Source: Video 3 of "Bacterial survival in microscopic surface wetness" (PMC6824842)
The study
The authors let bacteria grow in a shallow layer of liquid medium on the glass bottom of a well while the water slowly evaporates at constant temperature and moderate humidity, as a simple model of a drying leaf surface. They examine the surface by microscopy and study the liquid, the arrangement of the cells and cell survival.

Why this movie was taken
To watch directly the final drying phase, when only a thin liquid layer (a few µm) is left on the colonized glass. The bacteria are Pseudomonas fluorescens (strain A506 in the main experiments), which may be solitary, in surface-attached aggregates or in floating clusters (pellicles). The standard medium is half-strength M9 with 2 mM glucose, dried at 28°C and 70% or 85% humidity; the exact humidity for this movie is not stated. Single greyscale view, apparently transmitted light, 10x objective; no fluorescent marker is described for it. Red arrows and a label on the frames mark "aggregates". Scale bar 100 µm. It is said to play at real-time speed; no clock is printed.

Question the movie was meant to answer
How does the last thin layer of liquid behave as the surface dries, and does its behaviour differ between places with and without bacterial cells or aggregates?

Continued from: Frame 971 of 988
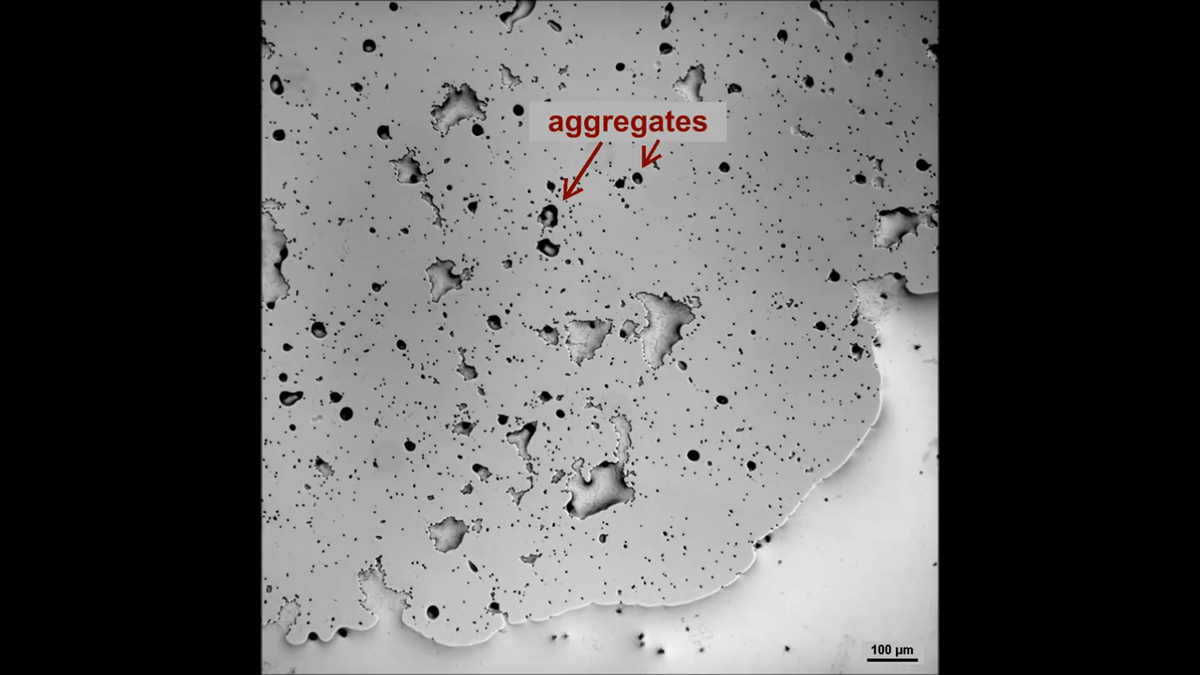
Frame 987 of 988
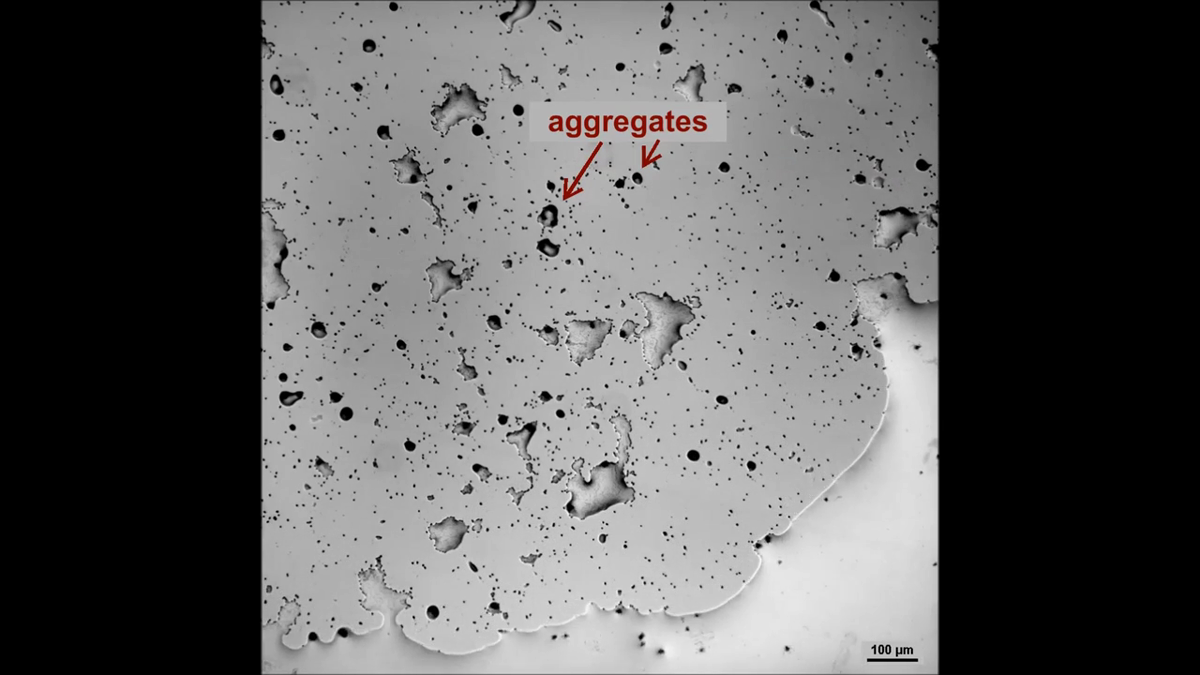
The bacteria are still pinning the last film as the movie ends, with only 16 frames since the previous note. The front gains roughly 15–20 µm across bare glass, but the two adjoining dense bodies on the lower right hold their corner while lobes bulge past on both sides. Another aggregate, just ahead of the lower edge before, is now reached by the front and catches it in small notches.

At lower left, the lacy patch's neck narrows to roughly 30 µm as lobes close in, but it does not break; the nearby pair still holds its deepening scallops. The right-margin patch also keeps its link to the film.

Earlier refuges look unchanged. Across the movie, bare glass loses its continuous film but keeps scattered microdroplets, while dense aggregates and lacy patches retain larger pockets, widest on the patches. In the study's leaf-surface analogy, clustering could therefore prolong wetness, probably in concentrated salts; survival itself is not shown.

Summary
*Pseudomonas fluorescens* sits under a thin evaporating film, as dense aggregates about 10 µm across and as flat, lacy patches. At frame 1 the film is continuous. By frame 85 a dry area has entered from the upper left, and its front sweeps about two thirds of the field by frame 847. Other dry areas enter from the top and merge with it by frames 309 and 567.

The front runs over bare glass as smooth lobes and catches on bacteria, probably because wettable cells and matrix pin the liquid edge. Dense aggregates do not move and detach in compact droplets, including the arrowed ones by about frame 503. Most lacy patches lie still at first, slide roughly 40–80 µm as the front nears, and then pin it. They are probably floating pellicle fragments, as the authors label similar patches in companion movies. The large central patch keeps two ragged puddles by frame 777, and the patch below it keeps one about 130 µm wide by frame 915. Cut-off refuges keep nearly the same footprint to the end, probably because concentrated salts slow evaporation; thinning at constant footprint cannot be excluded. The last film is still pinned at frame 987. The frames carry no clock, so frame numbers serve as times.

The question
The movie answers this clearly for visible aggregates and patches, and only partly for bare glass and solitary cells. The last liquid does not thin away evenly: a front retracts and breaks the film into droplets. Where aggregates or patches sit, the front is delayed and leaves larger pockets, roughly 20–50 µm around dense aggregates and 70–140 µm on patches (compare frames 1, 373, 539 and 847). Bare glass loses its film faster but is not fully dry, keeping hundreds of microdroplets about 6 µm across, most where no speck was resolved at frame 1. A commentary on this study reports that droplets form preferentially around aggregates and single bacteria, and that droplet size rises with the number of cells (PMC6824863). Single cells are barely resolved at 10x, so truly cell-free glass cannot be identified. This is one field without a sterile control, and it does not show survival.

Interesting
1. Lacy patches slide with the liquid while dense aggregates stay put, yet the same patches later hold the widest puddles. Many were motionless for hundreds of frames before moving, so displaced liquid ahead of the front may lift them and the thinning film may then set them down. I am confident of the movement, less so of the cause. Side-view confocal imaging of labelled cells and film surface would test it.

2. Neighbouring aggregates share water only when close. Three arrowed bodies within about 25 µm share one droplet while a fourth about 50 µm away keeps its own (frame 539), and a lower-left pair about 25 µm apart shares one (frames 623–847). This could decide whether groups exchange nutrients or signals. The outcomes are clear, but with few cases the role of spacing is a guess. Patterned aggregates or beads at set spacings would test it.

3. Many microdroplets form where no aggregate was visible, some from broken liquid bridges (frames 777–915). Others may hold solitary cells in very little water; the 20x companion movie marks one such cell, but this movie cannot show it. Fluorescent cells with a viability dye, imaged at high magnification beside a sterile-medium control, would separate cells, salt residue and film breakup.

